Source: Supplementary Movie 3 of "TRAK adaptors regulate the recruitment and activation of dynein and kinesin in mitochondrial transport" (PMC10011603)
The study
The authors rebuild parts of the mitochondrial transport machinery from purified proteins, without cells or mitochondria, and follow single fluorescent molecules on microtubules fixed to glass. TRAK adaptors link mitochondria to two opposing motors: kinesin-1 (plus-end-directed) and dynein with its partner dynactin (minus-end-directed).

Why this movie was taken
It puts both motors and one adaptor in the same chamber. Three-colour TIRF imaging, one panel per channel: left, kinesin-1 heavy chain KIF5B (Alexa488, cyan); middle, TRAK1 1-400, an N-terminal coiled-coil fragment (LD555, green); right, dynein (LD655, magenta). Dynactin is present but unlabelled, as is 5 nM MAP7, a kinesin-1 cofactor. Microtubules are not shown in any panel and their ends are not marked. Labelling may be incomplete, so some molecules may be dark. White arrowheads were added by the authors to point out selected spots. Exposure is 250 ms; the printed clock runs from 0.0 to 104.3 s over about 150 frames (about 0.7 s apart). Scale bar 5 µm.

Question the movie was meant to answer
When both motors and TRAK1 are present, how do the spots in each channel behave over time, and do spots in different channels coincide or move together?

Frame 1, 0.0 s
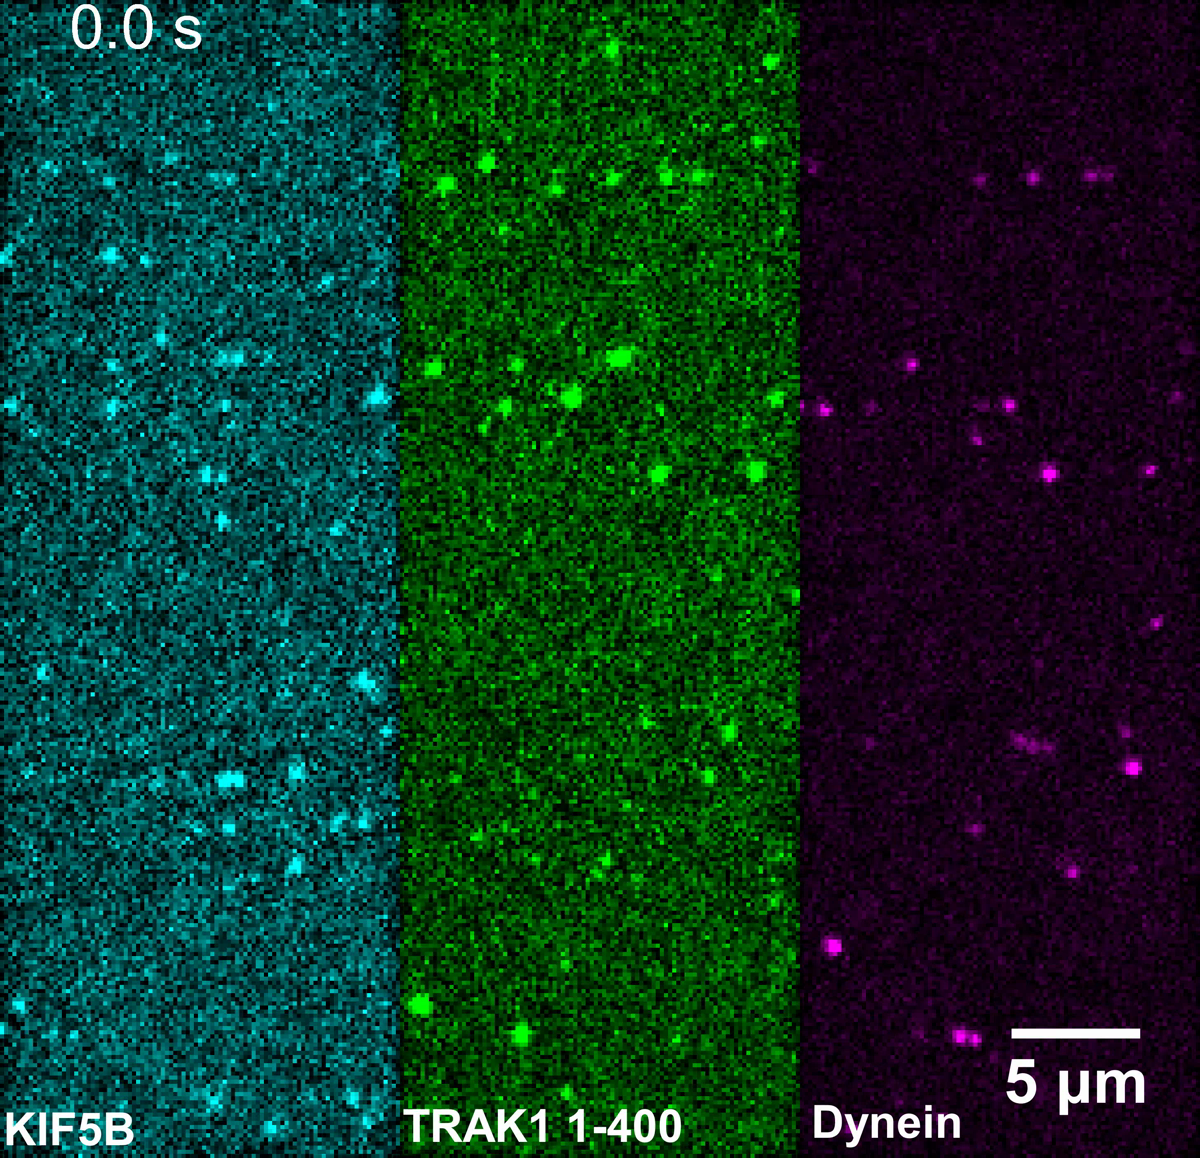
This is a stripped-down mitochondrial transport system: two opposing motors and an adaptor on microtubules fixed to glass, with no organelle. In cells, TRAK links mitochondria to kinesin-1, which walks toward microtubule plus ends, and to dynein-dynactin, which walks toward minus ends. From other work, kinesin-1 tends to fold into an inactive state that adaptors help relieve, MAP7 helps recruit it to the microtubule, and mammalian dynein moves over long distances mainly when an adaptor joins it to dynactin. The test is whether TRAK1 travels with one motor at a time or holds both, and which way such complexes go.

At time zero, all three proteins are already present as discrete spots, probably single molecules or small complexes. Many fall into shared, roughly horizontal rows, suggesting binding along unseen microtubules. Matching panel positions, several TRAK1 spots lie close to KIF5B spots, a few lie near dynein, and at least one position in the upper third has signal in all three channels. These are only candidate complexes: chance overlap is possible, and if the channels are exposed in turn, a moving complex would shift slightly between them. Many spots lack a partner, either because they are alone or because the partner is dark. One frame cannot separate walking, diffusing and stuck molecules.

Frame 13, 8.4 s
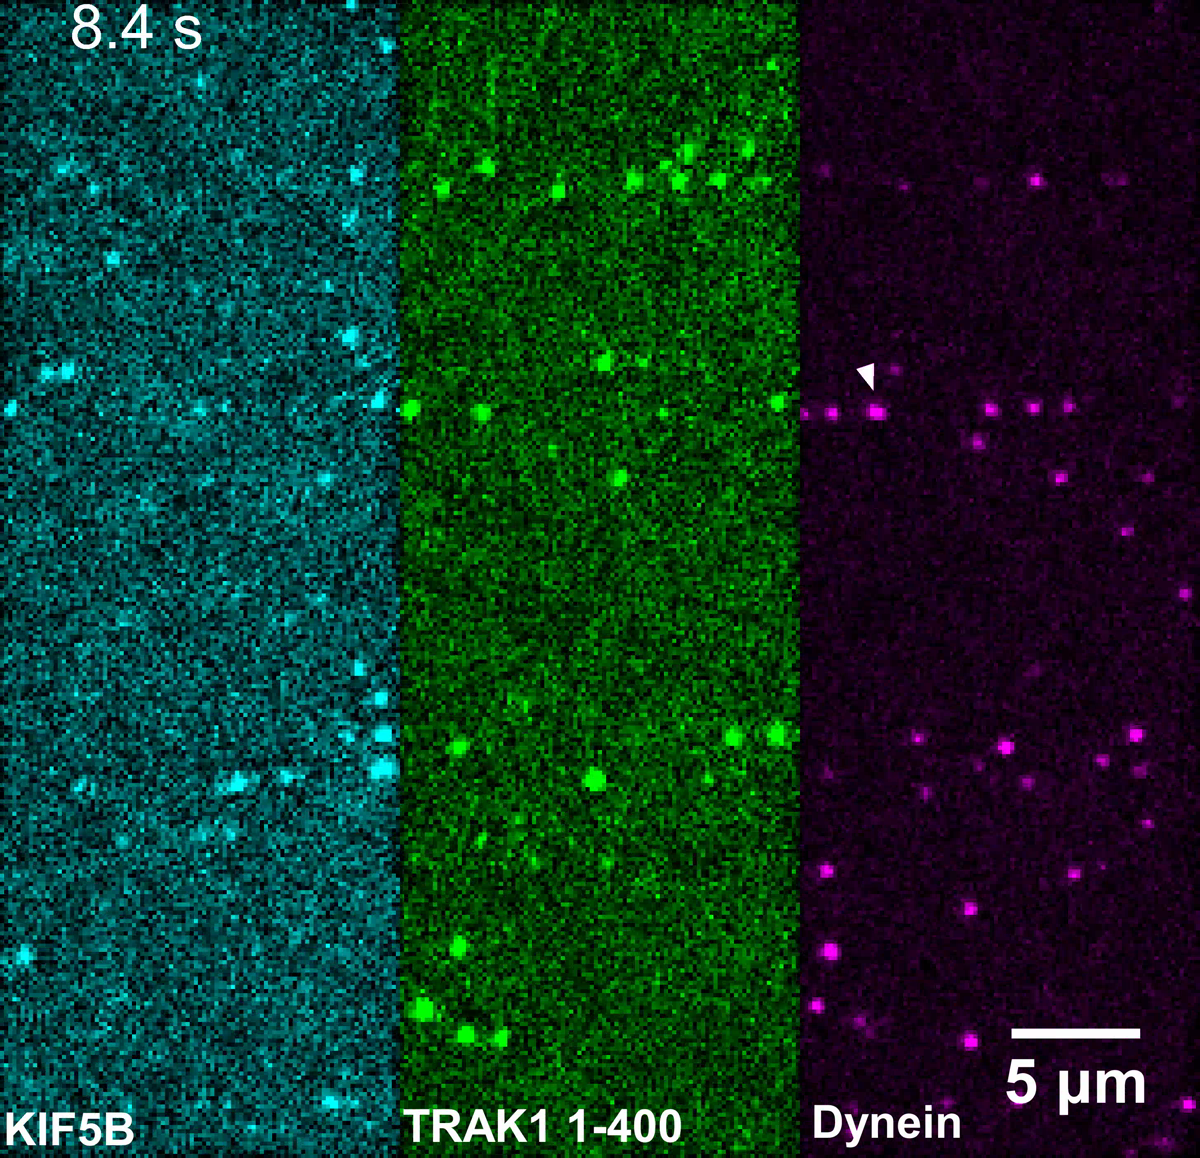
TRAK1 and dynein are travelling together. The authors' arrowhead follows one dynein that, from 2.8 s, runs along a single microtubule row in the upper third, covering roughly 6.5-7 µm by 8.4 s, about 1.2 µm/s. At each sampled time a TRAK1 spot sits at nearly the same panel position. This shared, one-way run makes chance overlap unlikely and fits motor-driven walking far better than diffusion.

No KIF5B spot keeps pace with this pair. However, from 0 to 4.9 s a KIF5B-TRAK1 pair runs ahead of it along the same row and in the same direction, about 3.7 µm at 0.8 µm/s. Kinesin probably drives that pair toward the plus end. If both runs use one microtubule, the dynein is being carried the kinesin way, perhaps by a dark kinesin. A neighbouring antiparallel microtubule, with dynein walking toward its minus end, remains possible because the ends are not marked.

Elsewhere, several dynein and TRAK1 spots and some KIF5B hold position, probably stalled or stuck, while other spots appear or vanish between time points. Binding alone evidently does not guarantee transport.

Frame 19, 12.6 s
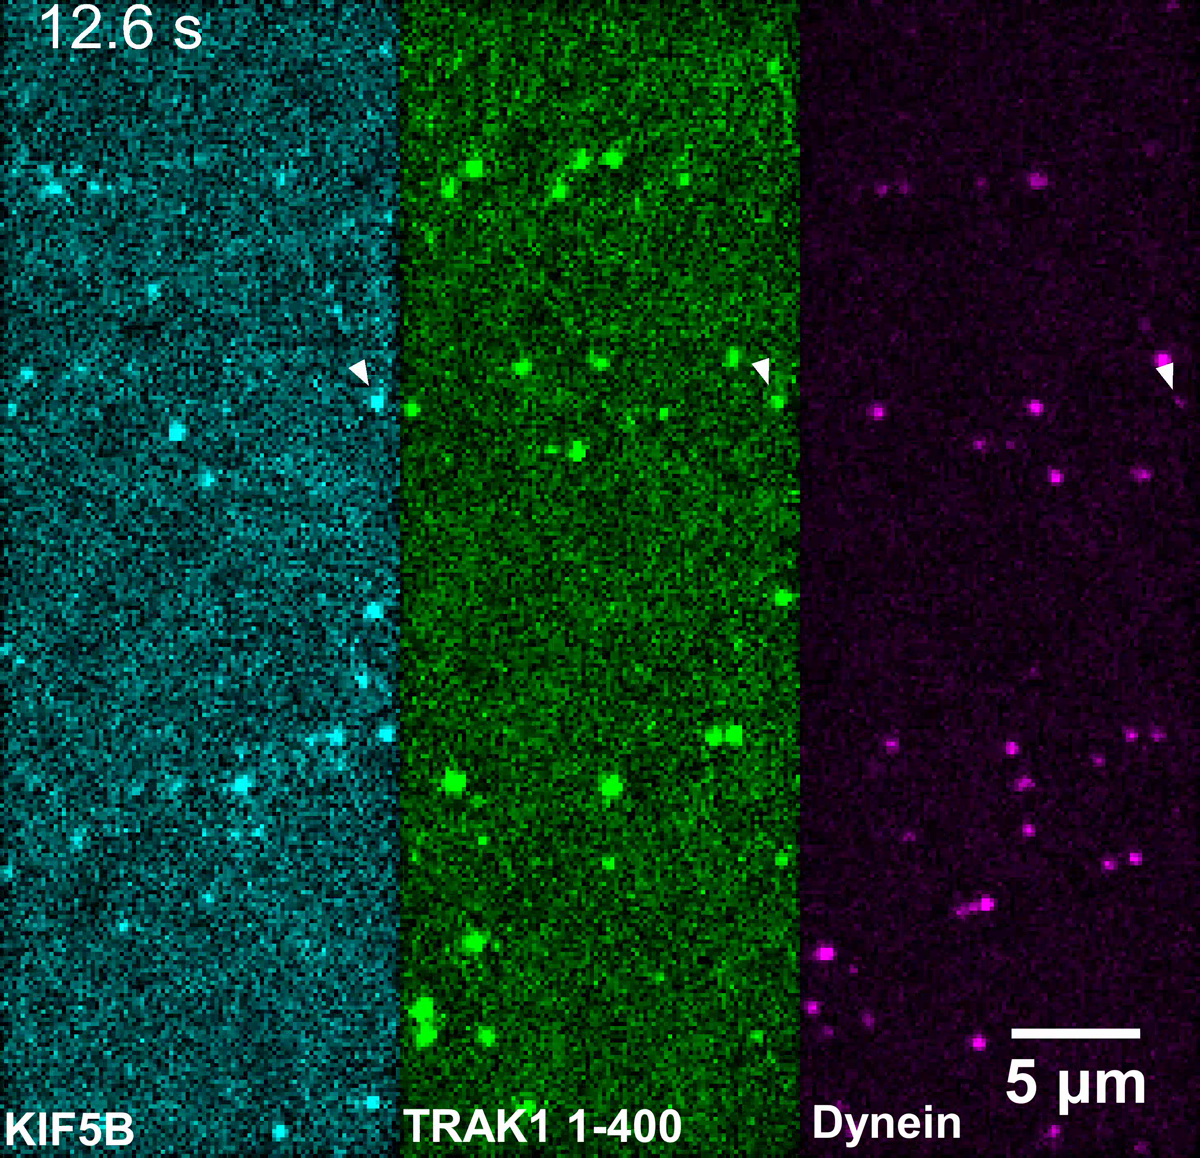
TRAK1 and dynein keep travelling together until they reach the edge of the field, at about 10.5-11.2 s. They cover roughly 3 µm more at about 1.1 µm/s, so the run totals at least 9 µm and its true end is unseen. The pair passes a dynein that stays behind on the same row, so active and inactive dyneins share one track. No KIF5B keeps pace over this stretch either. Because the earlier KIF5B-TRAK1 pair used this row in the same direction, a dark kinesin carrying dynein is the likelier reading; dynein walking on an antiparallel neighbour remains possible.

The arrowheads now mark a different assembly at the opposite end of this row, where KIF5B, TRAK1 and dynein coincide. All three have sat together here since the first frame, so this is a good candidate for one TRAK1 complex holding both motors, but it is neither a fresh arrival nor, yet, co-transport. The complex could be stalled by opposing or inhibited motors, held at an obstacle or microtubule end, or stuck to the surface. Only joint movement would rule out chance overlap.

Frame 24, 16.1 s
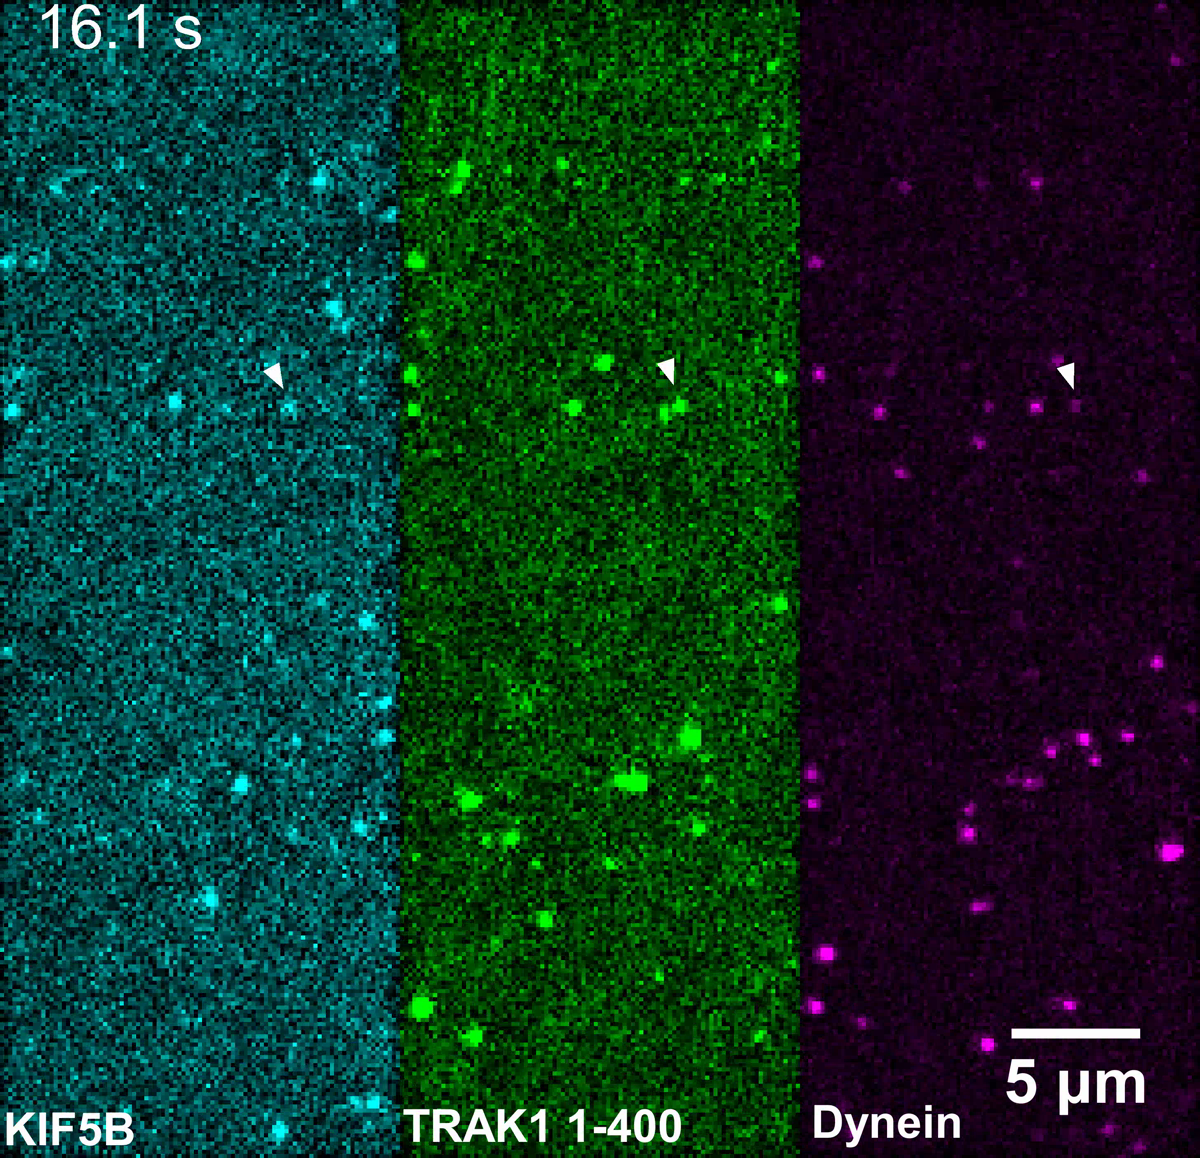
TRAK1 now carries both motors along one track. The KIF5B-TRAK1-dynein assembly that had been parked since the first frame leaves at about 13.3 s, and the three signals then run together for roughly 3.5-4 µm at about 1.2 µm/s. This shared departure and path rule out chance overlap and a permanently stuck complex. The small separation between signals appears only during motion, with dynein slightly ahead of TRAK1 and KIF5B slightly behind, as expected if the channels are exposed in turn.

The complex moves steadily, with no reversal or visible tug-of-war, so one motor probably drives while the other rides passively or weakly engaged. What released the pause is not visible.

The complex heads the same way as the earlier KIF5B-TRAK1 pair and the TRAK1-dynein pair on this row. Kinesin is therefore the probable driver, with dynein as cargo, as was found for the related adaptor TRAK2, where all 41 observed runs carrying both motors went toward the plus end (PMC8319186). Without marked ends this remains an inference.

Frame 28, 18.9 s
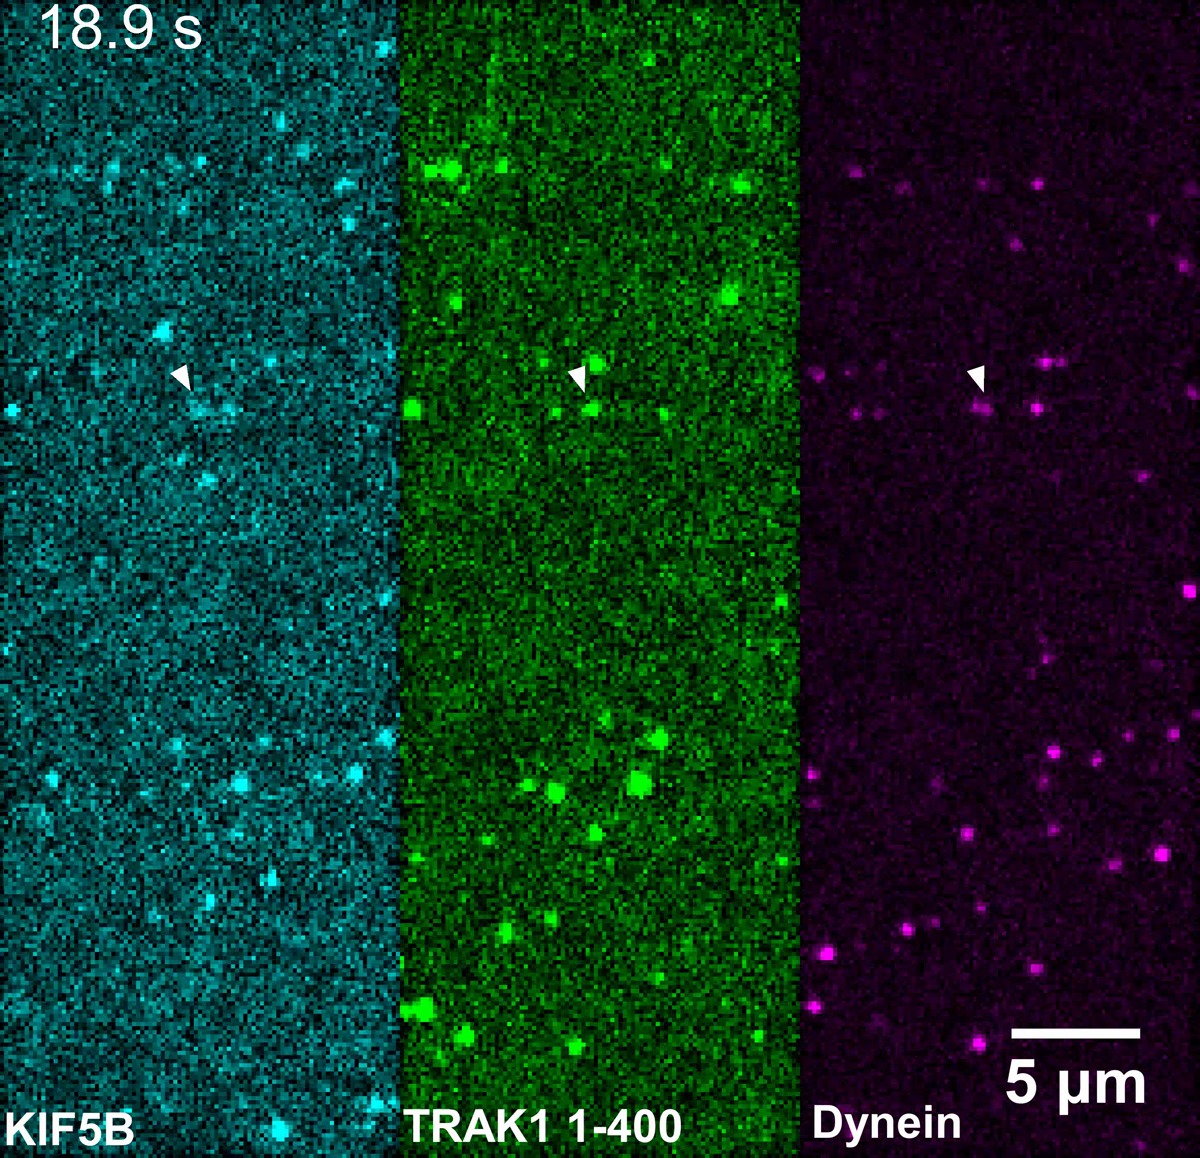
TRAK1 keeps both motors aboard as the complex continues one way along the same track. KIF5B, TRAK1 and dynein each advance another 3.5 µm or so by 18.9 s, at about 1.2-1.3 µm/s, bringing the joint run to at least 7 µm with no pause or reversal. Such persistence means the links between adaptor and motors outlast many steps. It also supports one motor driving while the other adds little resistance, though an engaged second motor that is easily overpowered cannot be excluded.

The complex also passes a parked TRAK1 at about 16.8 s and a parked dynein at about 17.5 s. Both stay behind, so the complex neither visibly collects them nor stalls there. They may sit on other protofilaments, or on a neighbouring microtubule in the same row. In other work, TRAK1 helps kinesin-1 keep walking where obstacles sit on the microtubule (PMC7305210). By 18.9 s the travelling dynein has probably reached yet another dynein, which blurs its exact position. Kinesin is still the likelier driver, from the direction it shares with this row's KIF5B-TRAK1 pair.

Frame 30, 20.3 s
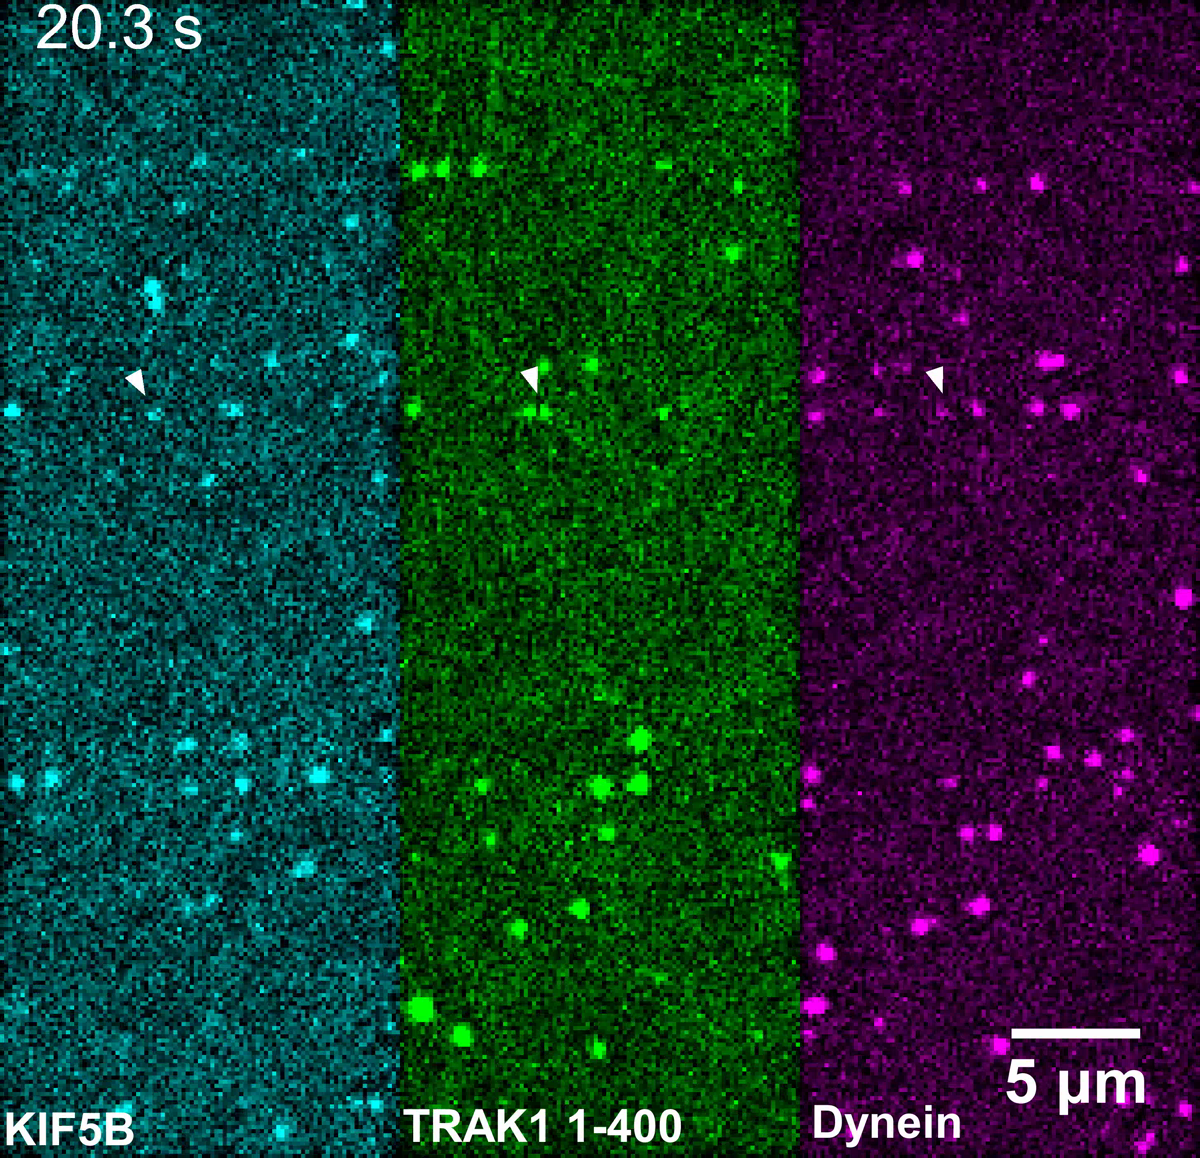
TRAK1 continues to hold both motors together, and the complex gets past another dynein without stopping. KIF5B, TRAK1 and dynein each advance about 1.7-1.8 µm in 1.4 s (1.2-1.3 µm/s), bringing the joint run to roughly 9 µm with no reversal. At 18.9 s the travelling dynein overlapped a second one. By 20.3 s the two have separated, with one left where it was and the fainter one moving on with TRAK1 and KIF5B, which supports the suspected encounter. The moving assembly apparently neither picks up the idle dynein nor is blocked by it.

Ahead on the same row, another TRAK1 also creeps the same way, at about 0.7 µm/s, so the complex closes on it from about 1.4 to 0.6 µm. No dynein accompanies it. A KIF5B shared its position while it was still parked (about 14.5-17 s), so a kinesin may be pulling it, now dark or bleached.

The whole dynein panel brightens, background included, for this one time point, so this is not recruitment. Kinesin remains the probable but unproven driver of the three-protein complex.

